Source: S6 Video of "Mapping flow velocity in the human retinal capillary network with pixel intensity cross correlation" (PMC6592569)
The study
The authors film the smallest retinal blood vessels of healthy young volunteers (23-33 years) through the eye with an adaptive optics flood-illuminated ophthalmoscope. They test a method that estimates blood velocity by comparing each pixel's brightness over time with that of other pixels one frame earlier or later.

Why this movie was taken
It is a high-quality example used to compare motion contrast (how much each pixel's brightness varies over time) with the reliability of the velocity estimate. No dye or label is used; contrast comes from the tissue and blood themselves. Top panel: raw frames. Bottom panel: the same frames after temporal filtering, which subtracts each pixel's slowly varying mean to bring out changes. The field contains capillaries and one larger arteriole crossing the frame. Acquired at 200 frames per second (5 ms apart); 30 frames. Illumination was 593 or 750 nm, not stated which here. No clock or scale bar; the paper's processed images are 1 µm per pixel, probably also here.

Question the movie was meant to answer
Where in the vessel network can moving blood be followed from frame to frame, and how does this compare with where brightness varies?

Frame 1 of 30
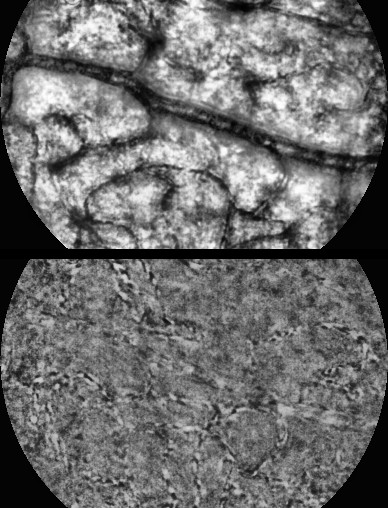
In the living human retina, an arteriole distributes blood to a mesh of capillaries that supply the inner retinal neurons. The arteriole crosses the field as a broad dark band with side branches, and narrower capillaries form arcs and loops around it. Blood darkens the vessels against light returned from the deeper retina, probably mostly the photoreceptor layer, by haemoglobin absorption or by refraction and scattering, depending on the wavelength used.

Capillaries are about as wide as a red cell, so cells normally deform and pass nearly in single file, separated by plasma gaps. That spacing gives each capillary a pattern that can be followed. Known capillary speeds of roughly 1–3 mm/s mean a cell moves about 5–15 µm in 5 ms. Arteriolar blood is usually faster, with many overlapping cells, so its pattern may be harder to match. The experiment asks where that matching works.

The network appears perfused: filtering reveals alternating bright and dark beads along the capillaries beside the arteriole and around a loop below it that is faint in the raw image, consistent with cells and plasma gaps. The arteriole, so prominent unfiltered, shows only weak, stretched streaks, probably because its blood is faster and less discretely patterned. Direction and speed cannot be read from one frame.

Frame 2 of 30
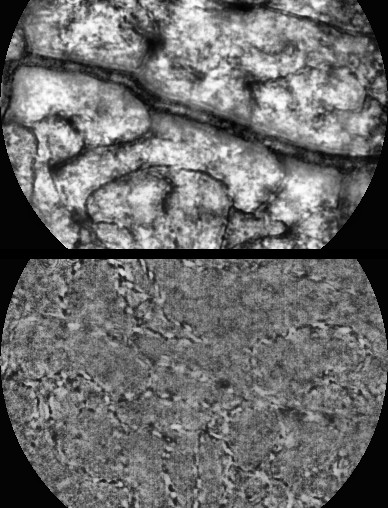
Blood keeps moving through vessels whose layout stays fixed. Over 5 ms, the cells and plasma gaps shift along the capillaries while the walls and branches in the raw view hold their places. The filtered beads are rearranged but stay on the same narrow paths, most clearly in the chains on the upper side of the arteriole and in the branching capillaries below it. This supports the reading of cells and gaps in near-single file. More of each chain stands out now only because the filtered background is quieter; the raw view is no sharper and no vessel newly fills.

The arteriole changes differently. A broad bright patch gives way to a dark one, and a compact dark patch appears nearer the arteriole's upper end. The bright patch has a plausible partner about 23 µm toward the upper end, assuming the paper's 1 µm scale, so the blood may be moving that way. One weak match does not settle it, and with beads this closely spaced one step cannot securely give capillary direction either.

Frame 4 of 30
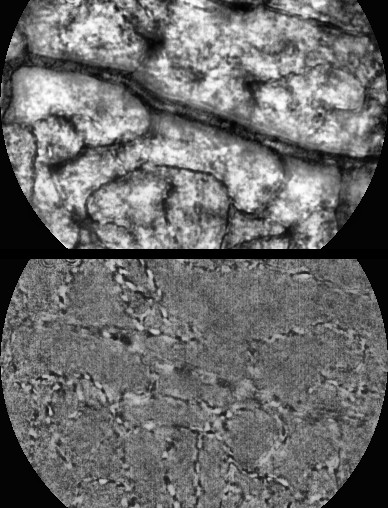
Blood in the arteriole keeps a recognisable pattern and runs toward the vessel's upper end. A compact dark patch in the middle segment, probably a denser group of red cells, shifts about 20 µm that way in each of the two steps since frame 2, roughly 4 mm/s at the 1 µm scale. A second dark patch has meanwhile come to lie almost where the first was 10 ms ago; it is a different group, and pairing the two would wrongly suggest that blood stood still or ran the other way. Other work puts small human retinal arterioles at about 2-4 mm/s [PMC7524838], so this pace is ordinary.

The side branch below the bend fills with a long pale, probably plasma-rich stretch that lies farther from the arteriole than 5 ms before, the first sign of outflow.

The capillaries keep carrying cells and plasma gaps along fixed paths, including a curved one below the arteriole that is now traced more completely. Their beads are too alike for me to pair by eye, so their direction remains open.

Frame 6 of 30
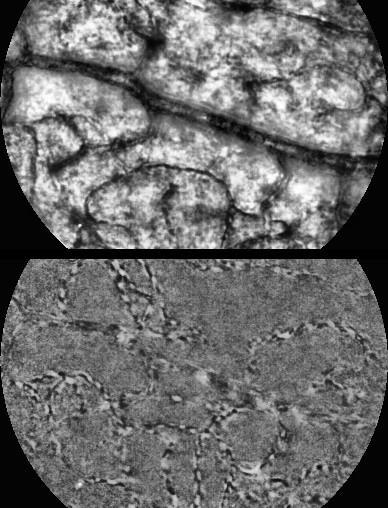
In the capillary ring below the arteriole, blood shows a direction: it runs down the side nearer the arteriole's lower end and around the far bottom. A pale segment about 25-30 µm long slides that way while dark cells fill the wall it left. It is probably an unusually long plasma gap, though a pale white cell is possible. Being longer than the usual cell spacing, it can be recognised again, unlike the crowded beads elsewhere. It covers about 24 µm in 10 ms, or 2.4 mm/s at the 1 µm scale, at the upper edge of published capillary averages.

In the arteriole, the dark group moves another 23 µm toward the upper end, and a pale, plasma-rich patch follows with a step of about 21 µm, so speed stays near 4 mm/s.

The pale stretch in the side branch travels on away from the arteriole and narrows as dark material fills in behind it, which supports outflow from the arteriole.

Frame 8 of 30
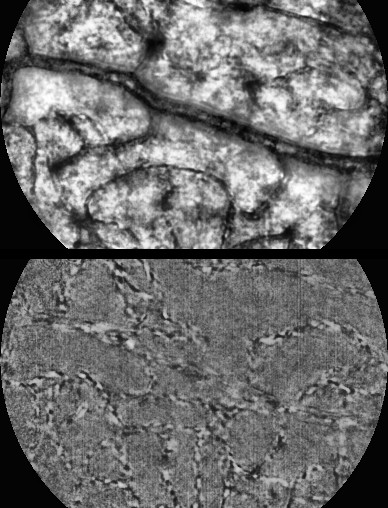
Blood in the capillary ring keeps moving along the course seen before. The long pale segment, probably plasma, rounds the ring's far bottom, by about 11 µm and then 6-7 µm in the two 5 ms steps, while dark cells occupy the wall it leaves. It shortens as it goes and the second step is smaller, so flow may slow a little at this turn, or the segment's ends may only be less clear there.

In the arteriole, a dark cell group and the pale, probably plasma-rich patch behind it enter the bend together. In the second step both shift about 15 µm toward the upper end with their order and spacing kept, a little less than in the straight stretches.

The side branch's pale stretch reaches its far part, having gone about 80 µm in 25 ms (3 mm/s), so outflow from the arteriole now rests on several steps in a row.

Capillaries elsewhere keep exchanging cells and gaps along the same paths, so weaker contrast in some does not mean lost perfusion.

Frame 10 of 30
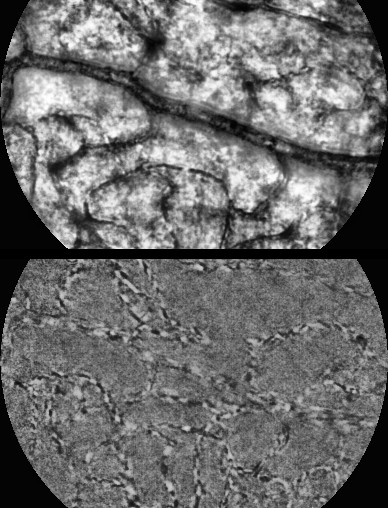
Blood in one capillary on the upper side of the arteriole flows away from the arteriole. A long pale segment, most likely plasma between red cells, shifts in that direction over both steps, and the dark segment ahead of it, probably one or more red cells, shifts with it. Each step covers about 8-9 µm, or 1.7 mm/s at the 1 µm scale, within the known capillary range. The capillary begins at the dark spot where the arteriole's short upper branch ends, so that branch probably supplies it.

In the arteriole, a compact pale patch stands out just past the bend at frame 9, even without filtering. It is the plasma-rich pocket that entered the bend 5-10 ms earlier: it moves about 20 µm toward the upper end to reach this place and about 18 µm farther in the next step, fading as it goes. That is nearly 4 mm/s. Blood in the arteriole can therefore be followed, although its patches change shape quickly.

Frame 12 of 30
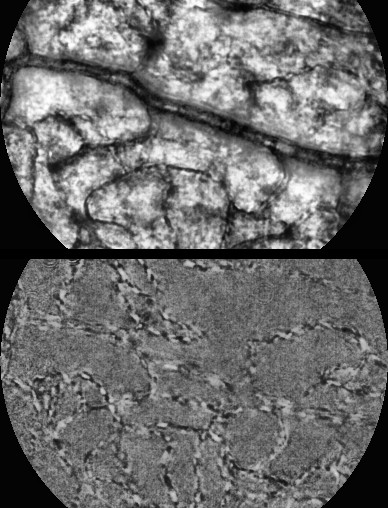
Blood in the arched capillary below the arteriole gives one of the clearest trackable motions so far. A pale bead, probably a short plasma gap, leads a long dark segment, probably a train of closely spaced red cells. Both shift along the top of the arch toward the arteriole's upper-end side, by about 12 µm in each 5 ms step. That is 2.4 mm/s at the 1 µm scale, inside the range I quoted for capillaries. The long train makes the pair distinctive, so mistaken matching is less likely than among evenly spaced beads. The bead could instead be a white cell with red cells queued behind it, but equal steps give no sign of slowing.

In the arteriole, the pale pocket from the bend travels on toward the upper end, by 22-25 µm per step, while another pale patch, still before the bend, moves 19 µm the same way. Blood on both sides of the bend agrees in direction, at about 4-5 mm/s.

In the side branch, a dark stretch and the pale one behind it lie one after the other along its outer half.

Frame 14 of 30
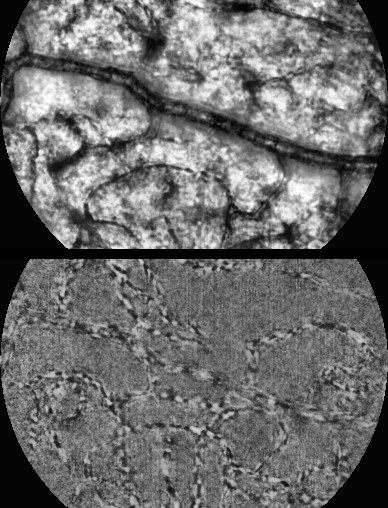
Blood in the arched capillary keeps moving toward the arteriole's upper-end side. The dark train advances about 13 and then 10 µm in the two 5 ms steps (2-2.6 mm/s at the 1 µm scale). It now looks like two or more shorter dark runs, but the gap between the main two was already there in frame 13 and travels with them, so the red cells are keeping their spacing rather than spreading apart.

The side branch leaving the arteriole near its bend turns from partly dark to pale near its origin, probably a plasma-rich stretch with few red cells, while a dark group slides on toward its far end. Plasma skimming, the uneven sharing of cells and plasma at a branch, could produce such alternation.

In the arteriole before the bend, a pale patch moves about 17 µm toward the upper end in the first step and cell groups near it fit shifts of about 20 µm the same way, so blood there still runs at roughly 3.5-4 mm/s.

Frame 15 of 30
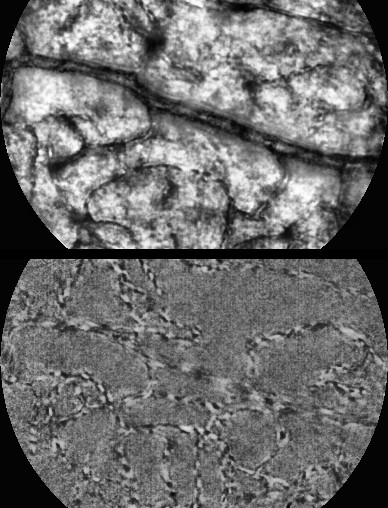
Blood in the arched capillary moves on toward the arteriole's upper-end side: its dark train and the pale gap behind it both shift by about 10-11 µm in 5 ms, again about 2 mm/s at the 1 µm scale. The two main dark runs of the train keep the gap between them, as expected if red cells travel in file without overtaking.

Before the bend, a dark cell group in the arteriole moves about 17 µm toward the upper end, and the pattern along the whole vessel fits the same shift. This is the flow direction, at about 3.4 mm/s, and no reversal is involved.

The side branch turns dark at its arteriolar end, with a pale stretch beyond. Red cells probably follow the plasma-rich stretch into the branch. In the short upper branch, too, a pale stretch that appeared at the arteriole 5 ms ago now reaches farther out.

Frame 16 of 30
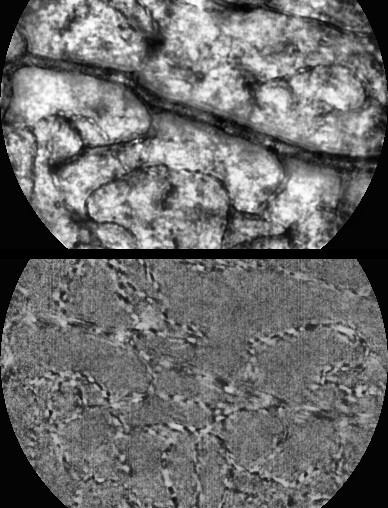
Blood in the arched capillary still moves steadily toward the arteriole's upper-end side: the pale gap behind the dark train moves about 10 µm, or 2 mm/s at the 1 µm scale, matching the last step. The beads behind it keep their order and shift by the same amount.

In the side branch, dark material replaces the pale stretch while a new pale bead appears near the arteriole. This fits red cells following plasma into the branch, although its contents change too quickly for a speed.

Before the bend, a pale patch in the arteriole shifts about 17 µm toward the upper end (3.4 mm/s), in step with the rest of the vessel.

A broad pale patch lies beside the arteriole's upper side. The raw view shows a short branch there, running from the arteriole to a dark spot. The patch is the plasma-rich stretch that entered this branch 10 ms ago, now filling much of it, with dark material, probably red cells, following at the arteriolar end.

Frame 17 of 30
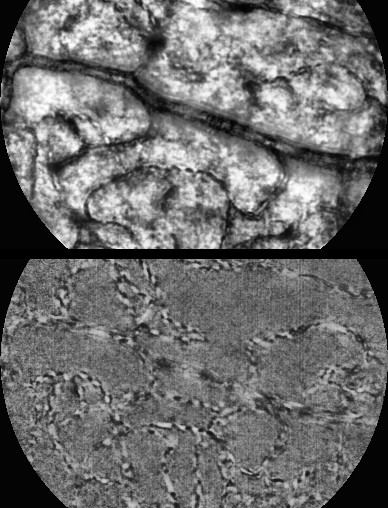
Blood in the arched capillary still flows toward the arteriole's upper-end side. The long pale gap moves another 10 µm or so in 5 ms (2 mm/s at the 1 µm scale), and the cells and gaps behind it fit the same shift in the same order. Several linked features make a chance match unlikely.

Before the arteriole's bend, two dark patches, probably denser red-cell groups, lie about 40 µm apart. The pale patch between them has moved about 15 µm toward the upper end. Past the bend, a brighter plasma-rich patch moves about 23 µm the same way, so blood runs somewhat faster in this last straight stretch than before the bend.

In the short upper branch, the pale stretch narrows along the vessel and dark material, probably red cells, borders its arteriolar end. Plasma-rich blood has entered and cells are following; the dark spot ahead is probably where the vessel turns to another depth.

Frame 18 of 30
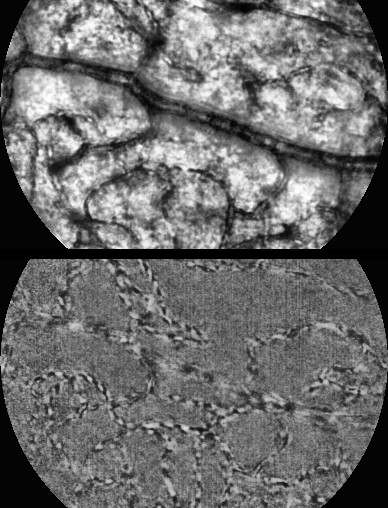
Blood in the arched capillary remains reliably trackable. The long pale gap and the next two pale gaps behind it all move about 11 µm toward the arteriole's upper-end side in 5 ms, or 2.2 mm/s at the 1 µm scale. A beaded chain also runs past the side branch to the loop beyond, but its beads step about 6 µm toward the arch, so the arch does not feed that loop; this chain and the arch are probably separate vessels that cross or meet.

In the short branch on the arteriole's upper side, the pale patch shifts about 13 µm away from the arteriole with dark material behind it. Plasma-rich blood followed by red cells is flowing out.

In the arteriole, a pale patch on each side of the bend moves toward the upper end, by about 19 µm before it and 24 µm past it (4-5 mm/s), two strong matches that agree in direction.

The side branch is now largely dark along its first part, probably filled with red cells.

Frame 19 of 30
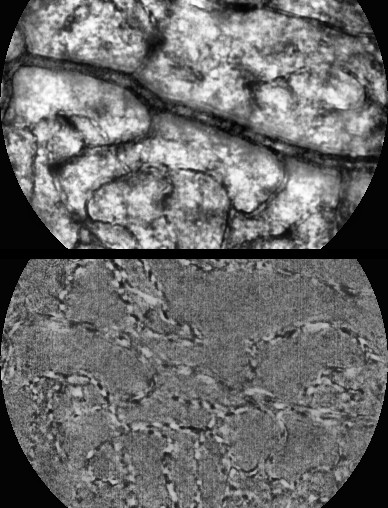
Blood in the arched capillary keeps its steady pace toward the arteriole's upper-end side. The same three pale gaps move another 11 µm with their order and spacing nearly preserved (2.2 mm/s at the 1 µm scale), followed by a long dark cell train. In the chain that runs from the loop beyond, beads move the other way, about 6 µm toward the arch (1.2 mm/s), so neighbouring capillaries carry blood in different directions and at different speeds.

Past the arteriole's bend, the plasma-rich patch moves another 22 µm toward the upper end, its third similar step in a row. Along the whole vessel the pattern fits a shift of about 18 µm. Where a pale patch now occupies the place of a dark one, the next part of the passing pattern has simply arrived.

In the short upper branch, the pale stretch passes the dark spot toward a nearby capillary, its front moving about 14 µm and the dark material behind it about 5 µm. Plasma-rich blood is probably entering a connecting vessel.

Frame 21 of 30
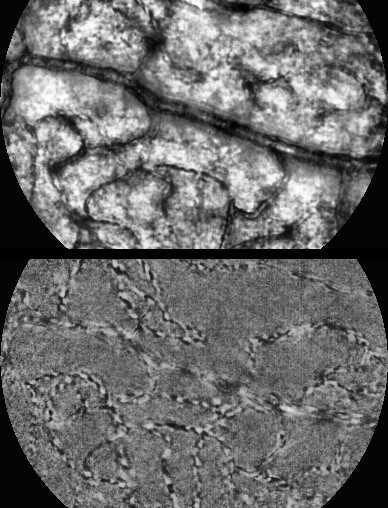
Red cells in the arched capillary still travel as a recognisable group. The long dark train stays intact over 10 ms and moves about 11 µm toward the arteriole's upper-end side in each step, as does the plasma gap just ahead (2.2 mm/s at the 1 µm scale).

Before the arteriole's bend, a dark cell group moves about 15 µm toward the upper end in the second step, and the vessel as a whole fits 18-19 µm per step. Nearer the lower end, a plasma-rich streak is bright even unfiltered and will be easy to recognise again.

The side branch turns from dark to pale within 5 ms, then shows alternating beads at its far end, so its red-cell content probably fluctuates.

On the upper side, the pale stretch that left the short branch moves on along the connecting capillary by 5-8 µm per step, thinning as it enters the narrower vessel, with dark cells ahead of it and behind. This supports outflow from the arteriole into that capillary.

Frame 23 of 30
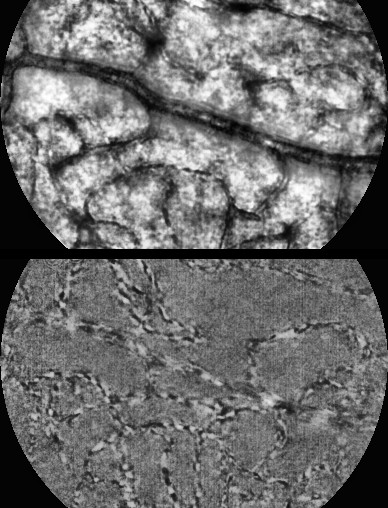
Red cells in the arched capillary continue toward the arteriole's upper-end side: the dark train advances about 10-11 µm per 5 ms step (2.1 mm/s at the 1 µm scale) and remains recognisable.

In the curved capillary on the arteriole's upper side, a long pale segment, probably plasma, and the red-cell train ahead of it shift together by about 7-9 µm per step (1.5-1.7 mm/s). They head for the capillary's sharp turn near a dark spot in the raw view, probably where the vessel changes depth. Two linked features over two steps make this direction convincing.

In the arteriole before the bend, the bright plasma-rich streak moves about 18 and then 12 µm toward the upper end, and the pattern along the whole vessel fits shifts of 18 and 15 µm (3-3.6 mm/s). This is real flow: the patches keep the same direction and a similar pace from step to step.

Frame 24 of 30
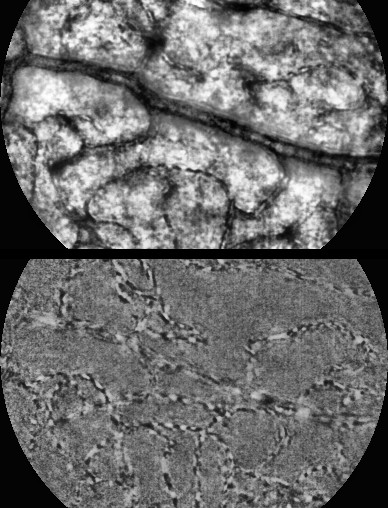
Blood in the arteriole before the bend again moves toward the vessel's upper end. The compact pale, plasma-rich patch steps about 14 µm that way, the clearest single match in this stretch, and the pattern along the whole vessel fits about 17 µm (3.4 mm/s at the 1 µm scale). Its patches keep changing shape, so a few of them can also be paired toward the lower end, but those pairings do not hold along the vessel.

In the curved upper capillary, the long plasma segment and the cells ahead move another 7-8 µm toward the sharp turn (1.5 mm/s), a third agreeing step. The arch's train and the pale gaps behind it also keep pace, at about 10 µm.

In the short upper branch, a new pale stretch that has appeared at the arteriole lies about 6 µm farther out, probably another plasma-rich portion entering.

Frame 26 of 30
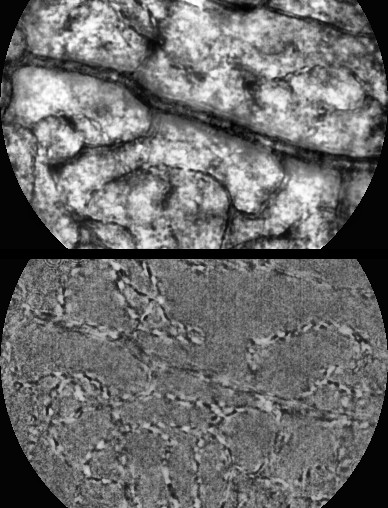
Blood leaves the arteriole through both small branches near its bend. In the short upper branch, the pale plasma-rich stretch moves about 10 µm outward per 5 ms step; dark material, probably red cells, then fills in behind it while a thinner pale line persists beyond. The side branch's far part fills with a long pale streak, which by 10 ms lies nearer its far end with dark material on the arteriolar side. A second passage in the same order strengthens outflow from both.

In the curved upper capillary, the plasma segment moves another 7-9 µm per step (1.6 mm/s at the 1 µm scale) to the sharp turn, with red cells behind.

Before the arteriole's bend, pale patches move on by about 15 µm in the first step, and the vessel as a whole fits 15 and then 17 µm toward the upper end. The arch's beads also pair in both steps, at about 10 µm toward the arteriole's upper-end side.

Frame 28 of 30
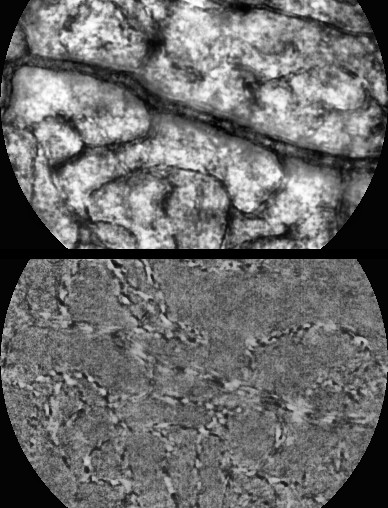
Blood in the arteriole can be followed through both steps. Before the bend, the conspicuous pale, probably plasma-rich patch moves about 18 and then 20 µm toward the upper end, or 3.6-4 mm/s at the 1 µm scale, with dark cell groups keeping pace in front of it. A second bright patch has arrived nearer the lower end by frame 28; it comes from behind and is not a downstream partner of the first.

In the short upper branch, the pale stretch moves past the dark spot and the branch behind it fills largely with dark material, probably red cells, again consistent with outflow. The side branch briefly carries a thin pale line along its length, then loses it, so plasma-rich blood has probably passed through.

The arch stays perfused and its beads still step about 11 µm toward the arteriole's upper-end side (2.2 mm/s), with a new dark train now forming a recognisable group.

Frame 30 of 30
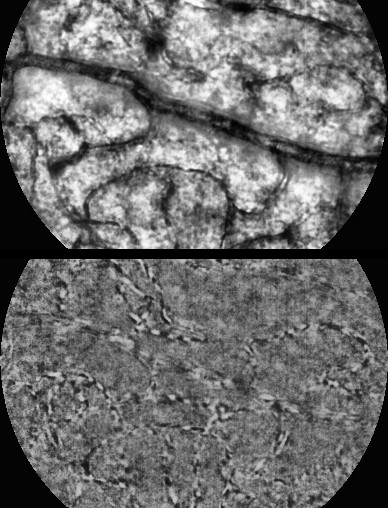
Blood in the arched capillary keeps its course to the end. Its pale beads, probably plasma gaps, and the dark cell train step about 9 and then 11 µm toward the arteriole's upper-end side (about 2 mm/s at the 1 µm scale). A short vessel just above the arch changes from beaded to largely pale, so a plasma-rich stretch probably fills it, without a clear direction.

Before the arteriole's bend, the pale patch moves about 20 and then 16 µm toward the upper end, the same direction as before, so arteriolar flow is still about 3-4 mm/s.

In the short upper branch, the previous pale stretch now lies in the connecting capillary, with dark cells behind. The filtered background is noisier here although the raw view is as sharp and steady as before, so fainter beads are not a sign of slowing. Overall, single-file capillaries give the firmest matches; the arteriole gives weaker ones that agree in direction and speed.

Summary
An arteriole and surrounding capillaries supply the inner retina; narrow capillaries pass red cells almost in single file, separated by plasma gaps. Over 145 ms, less than a typical resting heartbeat, the vessels kept their layout while their contents changed at every step. Blood in the arteriole ran toward its upper end, where the vessel divides, by about 18 µm per 5 ms step (3.6 mm/s at the paper's 1 µm scale), in the same direction at every step. The arched capillary below it carried cell trains and gaps toward the arteriole's upper-end side at about 2.2 mm/s throughout, and the curved upper capillary carried its contents to a sharp turn at about 1.5 mm/s, including one long plasma segment followed from about 50 to 130 ms. A capillary hanging below the arch carried very long pale and dark stretches at about 1 mm/s. The short upper branch sent plasma-rich and cell-rich portions out of the arteriole into a connecting capillary at about 1.7 mm/s; the side branch also carried blood away, but its speed is less certain. These speeds fit other work on small human retinal vessels, about 2-4 mm/s in arterioles and 0.7-2.5 mm/s in capillaries [PMC7524838].

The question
Moving blood can be followed through most of the network. Matching is firmest in single-file capillaries: the capillary below the arch, the curved upper capillary and the arch all keep their pattern well over 5 ms and still recognisably over 10 ms. The arteriole is harder, because its overlapping cell groups change shape: its pattern matches only about half as well and fades within 10-15 ms. Single patches there can be paired wrongly, but matching along the whole vessel gives one consistent direction and speed, far above what shuffled frame order gives. The side branch varies in brightness yet matches weakly, and closely spaced beads in some capillaries can be misread by eye. Brightness variation therefore marks where blood moves, but does not by itself show how well that motion can be followed. The raw views stay aligned and equally sharp, so neither misalignment nor lost focus explains the difference.

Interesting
1. Red cells in the arch travelled as long trains separated by long plasma gaps, one recognisable for about 40 ms (frames 16-24). This could mean uneven cell delivery at upstream branches, or queuing behind a white cell. The trains are fairly certain, their cause is not. Longer recordings following trains back to a branch would test this.

2. The small branches alternated between plasma-rich and cell-rich contents (frames 3-8, 14-20, 23-28), possibly from plasma skimming or fluctuating cell entry. Outflow is well supported in the upper branch and moderately in the side branch; the cause of the alternation is a guess. Counting cells in parent and branch would test this.

3. Flow slowed slightly across the clip, by about a tenth in the arch and the curved upper capillary; the arteriole's similar change is within its uncertainty, and the slow capillary below the arch held steady. A falling phase of the pulse could explain this, but less than one heartbeat was filmed. A longer recording with the pulse measured would test it.

